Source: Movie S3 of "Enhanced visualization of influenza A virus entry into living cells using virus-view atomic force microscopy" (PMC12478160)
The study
The authors combine atomic force microscopy (AFM), using a soft, ultra-narrow cantilever, with confocal microscopy to image single influenza A virions and the surface of living MDCK cells.

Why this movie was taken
It is a control for the imaging method. MDCK cells were inoculated with influenza A/WSN (H1N1) labelled with Alexa Fluor 594, and the same virions were imaged by confocal alone (Step I), then by confocal plus AFM scanning (Step II). Left: virus fluorescence (magenta). Middle: AFM surface topography, brighter is higher, 400 nm height range; it shows virions as well as membrane protrusions of the cell. Right: merge. Yellow arrowheads mark two virions. Each panel is 6.0 × 4.5 µm; 27 °C; one image every 10 s; scale bar 1000 nm. The frames seen are labelled Step II, 0 to 290 s; whether Step I frames are also in the file is unsure.

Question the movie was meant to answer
How do individual virions behave on the cell surface, and does scanning with the AFM cantilever affect that behaviour?

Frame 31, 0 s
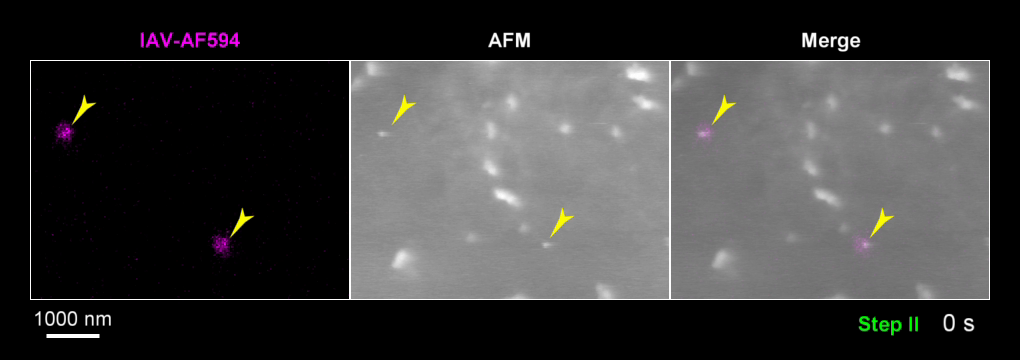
Two influenza A virions sit on the outer surface of a living MDCK cell, bound but not yet taken up. Each Alexa Fluor 594 spot coincides with a small raised particle in the topography, and the AFM tip can feel only what is exposed on the membrane. The fluorescence spreads wider than the particle because of diffraction, so the topography is the better guide to virion size and position. The larger, taller bumps carry no virus signal and are most likely the cell's own protrusions, such as short microvilli or small ruffles supported by actin; some form a loose row between the two virions.

From other work, haemagglutinin holds a virion through many short-lived bonds to sialic acid on surface glycoproteins and glycolipids, while neuraminidase cuts those sugars; exchange of bonds lets a virion creep without letting go (PMC5366856). It may then be captured, often by a clathrin-coated pit, and internalised. At 27 °C these steps should run more slowly than at 37 °C.

The experiment asks whether the scanning tip disturbs this weak hold by pushing, dragging or detaching virions. In the confocal-only Step I just before, the same two virions already wandered for 290 s, the upper by about 120 nm and the lower by about 80 nm in a typical 10 s, and the upper twice jumped about 300 nm. Both now lie within about 80 nm of where Step I ended, so the start of scanning has not displaced them.

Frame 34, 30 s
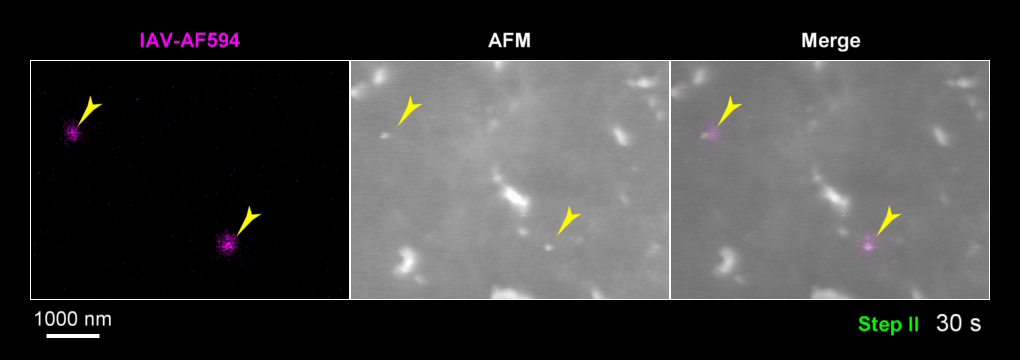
Both virions stay bound through three further scans while the membrane around them remodels. Between the first and last of these scans their fluorescent spots shift by roughly 100–150 nm in the same direction and keep nearly the same separation, and their AFM particles and the neighbouring protrusions shift the same way by about 50–100 nm. Stage drift or sliding of the cell surface explains this shared part better than both virions creeping in step. The upper virion also moves on its own: its spot drops about 100 nm by 20 s and returns about 150 nm by 30 s, when it lies nearly 200 nm from its particle while the lower spot still overlies its own. That one-sided offset fits a mobile virion sampled at different instants rather than misregistration of the two images. Neither virion shows clear dragging, detachment or uptake, so repeated tip passes have not visibly broken their hold.

The MDCK cell's protrusions change much faster. One isolated bump sinks within 10–20 s, and the upper members of the row flatten progressively. Lower in the row, the elongated protrusion enlarges, and another toward the cell area right of the row lengthens. Local actin assembly and disassembly probably drive this turnover, as expected of short microvilli or small ruffles, although tip contact could contribute.

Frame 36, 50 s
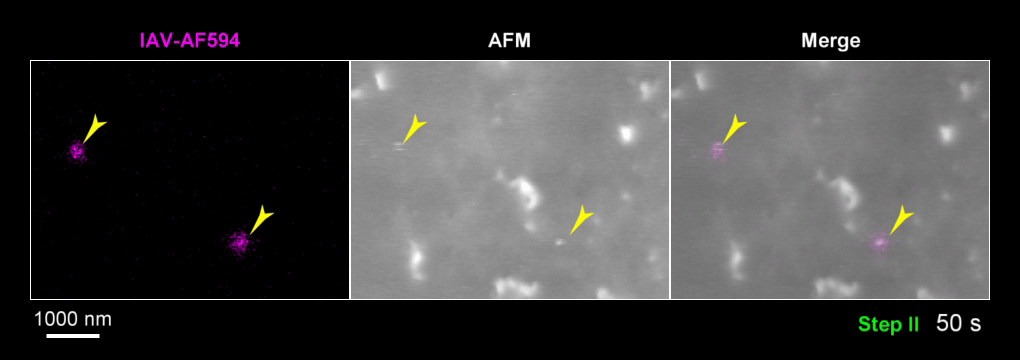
The upper influenza virion now creeps across the MDCK surface while staying bound, whereas the lower one mostly travels with the cell surface around it. Between 30 and 50 s the upper virion's fluorescence shifts about 350 nm toward the lower part of the field, while protrusions near it move little in that direction, so drift cannot explain it. Haemagglutinin bonds breaking and re-forming, helped by neuraminidase, could produce this movement, as could diffusion of the bound receptors. The lower virion moves about 200 nm sideways, but protrusions near it shift roughly 130–200 nm the same way, so drift or sliding of the membrane accounts for most of its path.

The upper virion appears in topography as separate streaks at 50 s, probably because it shifted between scan lines or under the tip. This suggests a loose hold. Its motion across the scan lines argues against simple dragging along them, though local nudging remains possible. Both particles remain exposed, so neither is internalised.

The cell keeps remodelling: the central protrusion bends into a hook, and the one at the lower edge changes from a smooth arc to a wavy ridge, probably through continued actin turnover.

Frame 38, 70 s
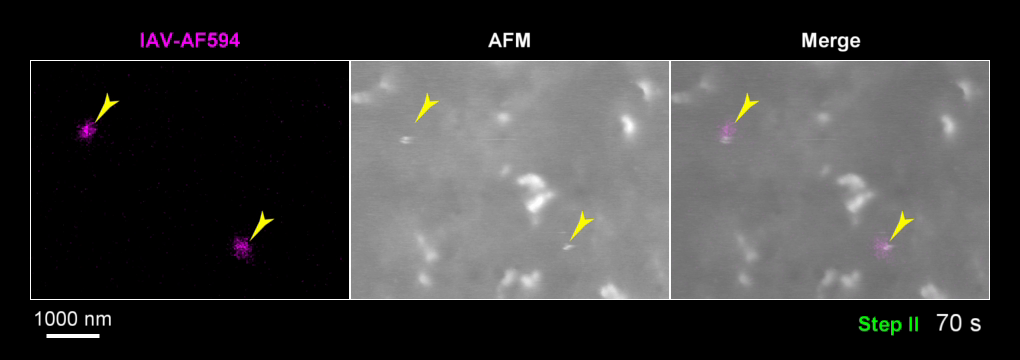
The upper virion reverses course while staying attached to the MDCK surface, which looks more like wandering than directed transport. Its fluorescence moves about 400 nm, mainly back toward the top of the field, and smears along that path at 60 s. Its AFM particle moves only about 200 nm, probably because the two methods sample a mobile virion at different instants. Haemagglutinin bonds that break and re-form, or mobile receptors, would allow this. The reversal argues against steady pushing by the tip, but not against occasional nudges.

The lower virion's small, mostly sideways shift resembles that of neighbouring protrusions, so drift could explain most of it. The two virions are therefore probably held with different firmness, and both remain exposed.

The cell's ridges break up: the hooked protrusion and the wavy lower one each split into two lobes, the lower-left one flattens, and a new bump rises by 60 s and persists. Local actin disassembly and regrowth could do this within tens of seconds.

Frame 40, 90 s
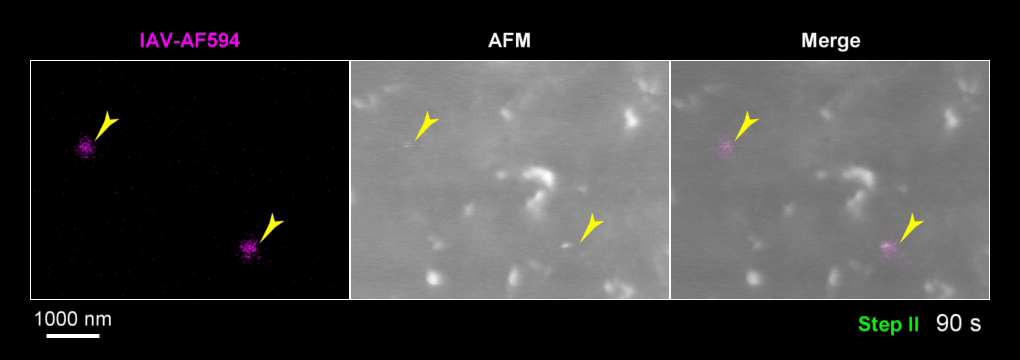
The upper influenza virion wanders again but stays bound to the MDCK cell. Its Alexa Fluor 594 signal moves about 300 nm toward the lower part of the field, with a small sideways step out and back. Nearby protrusions shift less than 100 nm and do not share this descent, so drift cannot explain it. Another reversal fits loose, multivalent haemagglutinin attachment, though tip nudges remain possible.

Its topography dwindles from a bright double streak to faint lines while the fluorescence persists, so the virion has not left. It probably shifted during scanning; early sinking into the membrane would also reduce its height, but one faint scan cannot show uptake. The lower virion stays exposed, its AFM particle moving under 100 nm, consistent with a firmer hold.

The cell's central protrusion regains its hook as the upper lobe extends and the lower one shrinks. By 90 s, small bumps rise on both sides of it, a lower-left bump grows, and one bottom-edge lobe flattens, probably through locally independent actin turnover.

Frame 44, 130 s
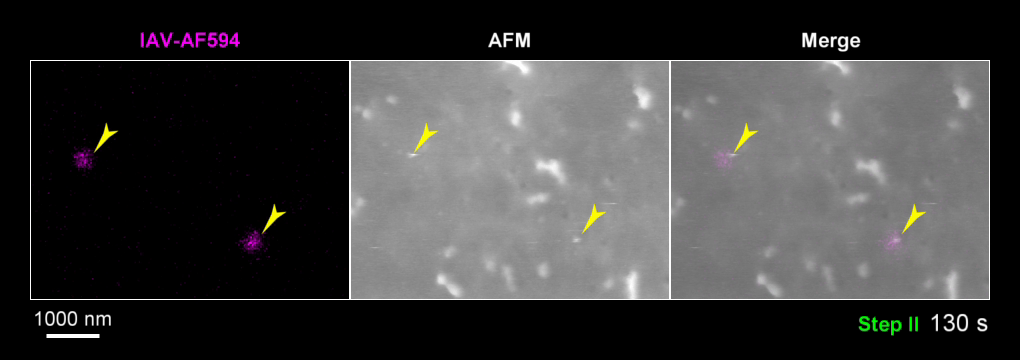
The upper influenza virion takes one quick step, then stays more local, and remains bound outside the MDCK cell. Its Alexa Fluor 594 signal moves about 250 nm toward the lower field by 100 s, then wavers by roughly 100 nm. Its AFM particle becomes clear again, which weakens the earlier idea that it was sinking into the membrane. By 130 s the two signals are offset by nearly 200 nm, probably because the virion is still mobile between samplings. The lower virion creeps about 200 nm sideways over 40 s, much like nearby protrusions, so drift may explain most of it. Scanning has detached neither virion.

The cell's central hook separates into two ridges by 120 s, and the lower one shrinks. In the upper-right cluster, the dominant bump subsides while its neighbour grows, which looks more like local replacement than one protrusion travelling. Another bump fades at 100 s and regrows, and a tall ridge appears at the top edge, consistent with locally independent actin turnover.

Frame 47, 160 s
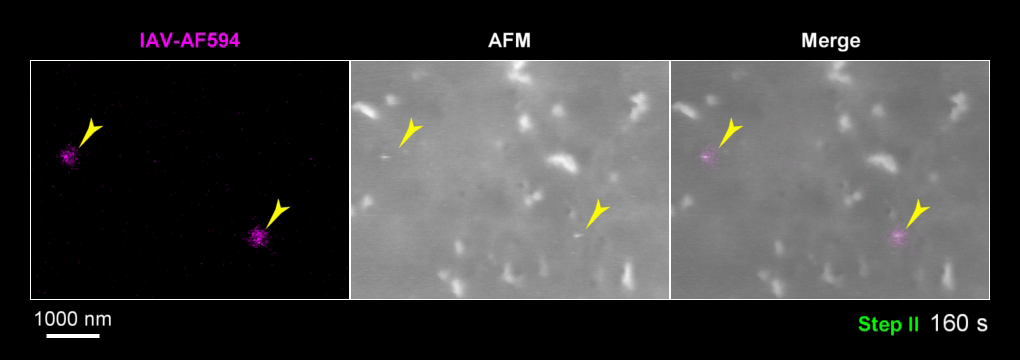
The upper influenza virion makes another quick sideways step across the MDCK surface, then settles into a slower local wander without detaching. Its AFM particle moves about 400 nm within 10 s, then only about 100 nm over the next 20 s. Its Alexa Fluor 594 signal follows more gradually, shifting nearly 400 nm sideways by 150 s before partly turning back. Neighbouring bumps do not share the step, so drift cannot explain it. Several haemagglutinin bonds may have let go before others formed, although the step lies along the AFM streaks, probably the fast-scan axis, so a tip nudge remains possible. The lower virion stays within about 150 nm, consistent with a firmer hold. Both remain exposed, with no sign of uptake.

The cell's flatter membrane now shows small round dimples, two of them side by side from about 140 s. They are probably endocytic pits, clathrin-coated ones being likely, although clathrin is not labelled here, and neither holds a marked virion. Another dimple beside the protrusion below the central bar gains a bump on its rim at 150 s, which contributes to that protrusion's forked look. The upper-left bump lengthens into a ridge, and a bump beside the upper virion rises at 140 s and is gone by 160 s, which could be actin turnover or an endocytic swelling.

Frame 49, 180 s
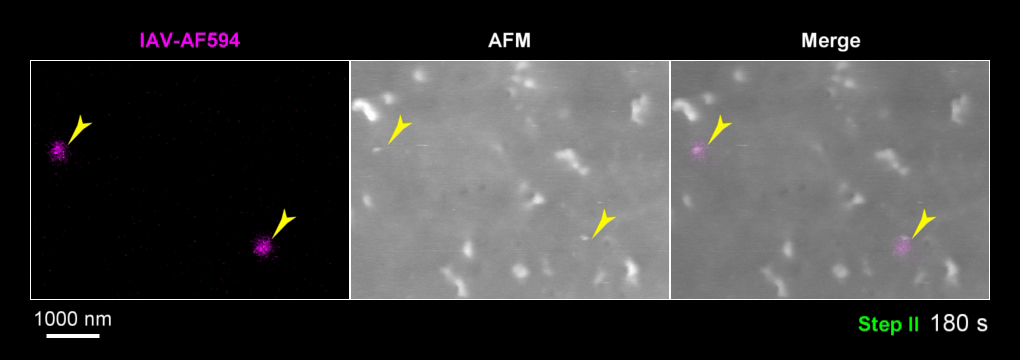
The upper influenza virion takes another short step while still bound, then slows. Between 160 and 170 s its AFM particle shifts about 150 nm sideways and breaks into streaks, as if it moved between scan lines, and its fluorescence shifts about 200 nm. By 180 s it is compact again and has moved under 100 nm more. Neighbouring bumps stay put, so this is not drift; loose haemagglutinin bonds letting go and re-forming would fit, as would a tip nudge.

The lower virion's particle creeps about 100 nm sideways, no more than nearby protrusions. Its fluorescence descends further and now lies almost 200 nm from the particle, so it may be less firmly held than earlier notes suggested, although misregistration is possible. Both virions remain exposed.

The cell's upper-middle bumps flatten and the top-edge ridge breaks into small bumps, while the upper-left ridge bends and a bump beside it rises. The central bar gains a beaded tail. This uneven loss and growth again suggests local actin turnover.

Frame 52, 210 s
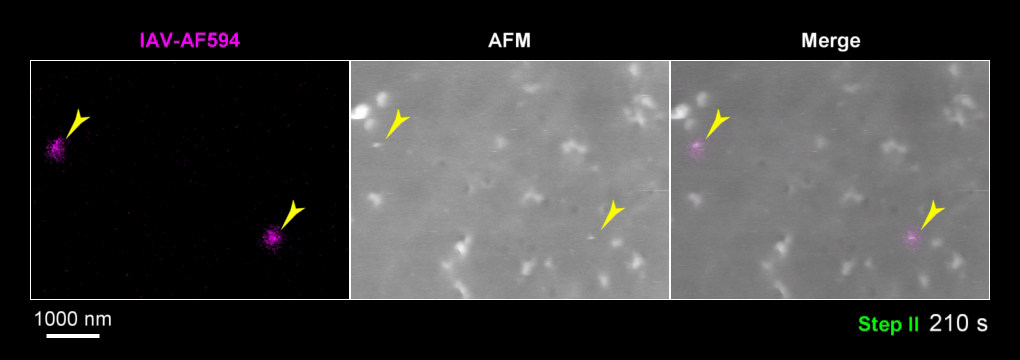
The lower influenza virion now makes the larger move, while the upper one pauses; both stay bound and exposed on the MDCK cell. The lower virion's Alexa Fluor 594 signal steps about 200 nm sideways between 190 and 200 s, and its AFM particle makes a similar step by 210 s, when the two coincide again. Nearby protrusions shift less than half as far, so drift explains only part of it. The earlier offset probably reflected a mobile virion sampled at different instants; its hold is firmer than the upper virion's in most intervals but not fixed. Haemagglutinin bonds letting go and re-forming would fit, although a sideways tip nudge remains possible. The upper virion stays within roughly 100 nm.

Away from both virions, the cell begins to close two endocytic pits. The side-by-side dimples, each roughly 150–200 nm across, stay open to 200 s, and by 210 s a crescent of raised membrane stands on the rim of each; a third dimple has opened in the membrane above the lower virion by 200 s. In COS-7 cells such one-sided swellings are driven by actin and cap clathrin-coated pits (PMC5953504), so the same is likely here. Meanwhile the upper-left ridge splits into two bumps, the central bar loses its tail, the upper-right cluster breaks up, and a bump rises beside the lower virion by 200 s and persists.

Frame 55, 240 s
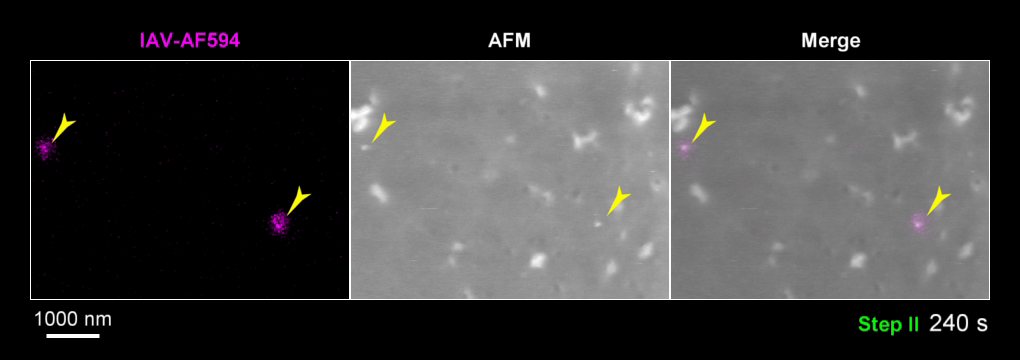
The upper influenza virion resumes wandering on the MDCK surface, while the lower one now mostly moves with its surroundings; both stay bound and exposed. Until 230 s the upper virion's AFM particle creeps about 240 nm toward the lower field, unlike neighbouring bumps. By 240 s its Alexa Fluor 594 signal and particle jump together about 300 nm, mainly sideways. Drift cannot explain either move; haemagglutinin bonds releasing and re-forming would, and a jump of this size also occurred in Step I without the tip, although a nudge cannot be excluded for this one. The lower virion climbs steadily by about 300 nm, but nearby protrusions shift about 250 nm in a similar direction, and the dimple above it climbs too. Stage drift or sliding of the cell surface probably explains most of this.

The cell closes the two side-by-side pits within about 20–30 s. Their rim crescents grow at 220 s, a bump replaces each dimple by 230 s, and by 240 s one bump has flattened and the other is fading. This probably is actin-driven capping at the end of endocytosis, so some of the small, short-lived bumps elsewhere may be endocytic rather than microvilli. No virion enters these pits. Elsewhere the bump below the upper virion lengthens into a bar, the upper-right cluster rebuilds into a curved ridge, and the bump beside the lower virion fades.

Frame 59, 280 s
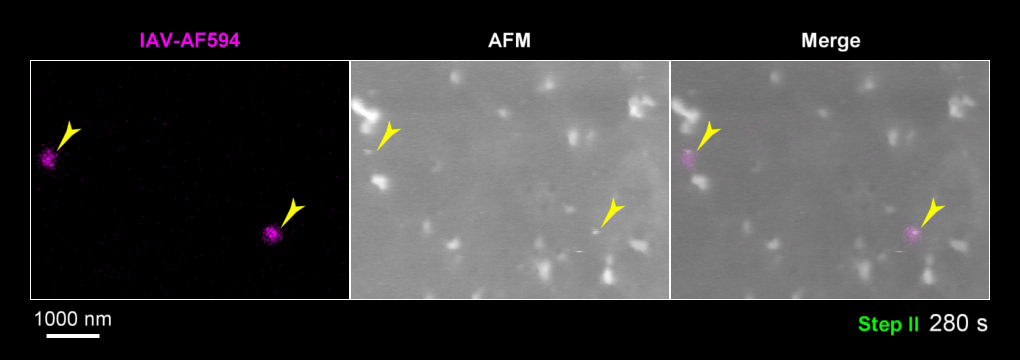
Both influenza virions keep wandering on the MDCK surface, each on its own schedule, and both stay bound. The lower virion's Alexa Fluor 594 signal drops about 150 nm between 250 and 260 s and then creeps sideways; its AFM particle descends more gradually, partly with its neighbours, undoing part of its earlier climb. The upper virion shifts sideways by over 100 nm until 260 s, then jumps back between 270 and 280 s, its particle by about 200 nm sideways and its fluorescence by about 280 nm sideways and downward. The bump beneath it hardly moves in that step, so drift cannot explain this. The staggered steps fit haemagglutinin bonds releasing and re-forming independently and argue against a steady tip push, though single nudges remain possible. The upper particle is cut by the edge of the scanned area near 260–270 s, so its weak streak at 270 s does not suggest sinking; by 280 s its height is back within its usual range.

The cell caps a third pit. The dimple above the lower virion, open since about 200 s, gains a crescent on its rim by 250–260 s, a bump covers it at 270 s, and that bump is shrinking by 280 s, again without a virion inside. The central branched protrusion splits into two lobes, the bar below the upper virion becomes compact, and a new bump near the top edge appears by 270 s and persists.

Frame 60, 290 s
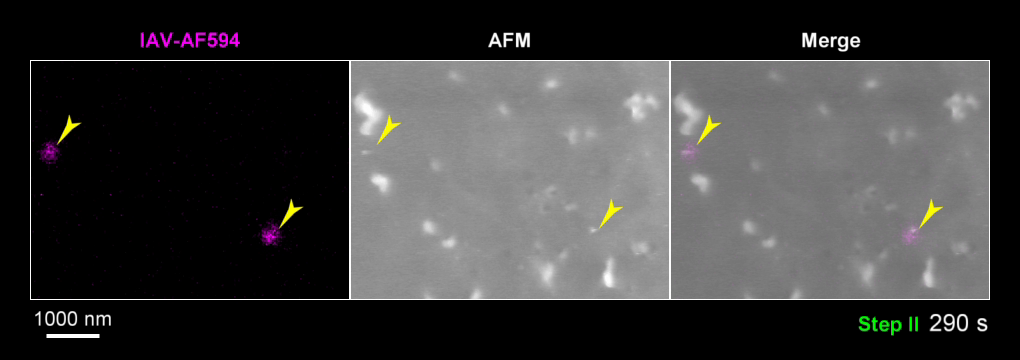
Both influenza virions end the scanning series still bound to the outside of the MDCK cell, in a quiet interval. The upper virion's Alexa Fluor 594 signal shifts about 120 nm back toward the top of the field, while its AFM particle moves only about 60 nm. The particle's height stays within its usual range, so it remains exposed and nothing suggests sinking into the membrane. The lower virion moves only about 50 nm, no more than measurement error.

Over 290 s neither virion detached or was clearly internalised, and their independent, reversing steps fit weak haemagglutinin bonds that release and re-form. Their typical 10-s steps, about 140 nm for the upper and 80 nm for the lower, are close to the 120 and 80 nm seen in the scan-free Step I, and the upper made two jumps of about 300 nm in each. Scanning has therefore neither broken their hold nor measurably changed how they move, although two virions would hide a modest effect.

The cell's upper-left ridge thickens and bends, the upper-right cluster branches, and the neighbouring pair flattens, probably through continuing local actin turnover.

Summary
Influenza A virions stay on a living cell through many short-lived haemagglutinin–sialic acid bonds, while neuraminidase cuts the sugars; exchange of bonds permits motion without release (PMC5366856). Two virions were followed on an MDCK cell, for 290 s by confocal alone and then for 290 s with AFM scanning. Both wandered in both parts and stayed exposed during scanning. The upper one took larger, reversing steps, with jumps near 140 and 240 s. Its net shift in the image was only about 0.5 µm, but relative to the protrusions around it, it moved roughly 1 µm. The lower one shifted about 0.9 µm in the image, yet nearby protrusions moved about as far in much the same direction, so stage drift or sliding of the cell surface carried it and its own net motion was only about 0.2–0.3 µm. The cell's protrusions grew, split and flattened within tens of seconds, probably through actin turnover, and at least three small pits were capped by rim swellings between about 210 and 280 s, probably by endocytosis. Neither virion was seen to detach, enter a pit or be clearly internalised.

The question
Virions behave as bound, mobile particles with their own pauses and steps, and scanning did not measurably change this. Between Step I and Step II the typical 10-s step went from about 120 to 140 nm for the upper virion and stayed near 80 nm for the lower; neither difference stands out from the scatter. The upper virion made two jumps of about 300 nm in each Step, so such jumps do not need the tip. Steps along the fast-scan axis did not lengthen in Step II, which argues against dragging, and fluorescence did not fall. Changes in the spacing of the two virions, which cancel stage drift, gave a mean squared 10-s step 1.3 times larger with scanning (95% range about 0.8 to 2.2). A modest effect or a rare nudge therefore remains possible, and two virions on one cell are a small sample.

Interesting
First, the two virions differ. The upper one's steps were larger in both Steps, so this is not caused by scanning. It may have fewer bonds, or sit on membrane with different receptors. The virions' separation grew from 3.6 to 4.4 µm during scanning; both halves of the protrusion field shifted sideways by the same amount, so the upper virion's own wandering explains this better than a spreading surface. I am confident of the difference, unsure of its cause; more virions with neuraminidase inhibition would test it.

Second, three round dimples, roughly 150–220 nm across and open for about a minute or more, each gained a one-sided crescent, then a bump, which flattened 10–20 s later. In COS-7 cells this is how actin caps clathrin-coated pits, which average about 80 s (PMC5953504). Some short-lived bumps read as microvilli may therefore be endocytic caps. I am fairly confident of capping, less so of clathrin; labelled clathrin and actin would settle it. Both virions stayed outside these pits, so the cell was taking up membrane while these virions were not captured.

Third, the upper virion's AFM particle nearly vanished once, at 90 s, while its fluorescence persisted, and was back at 100 s. Motion during the scan explains this more easily than brief sinking into the membrane. Faster, smaller scans could distinguish them.

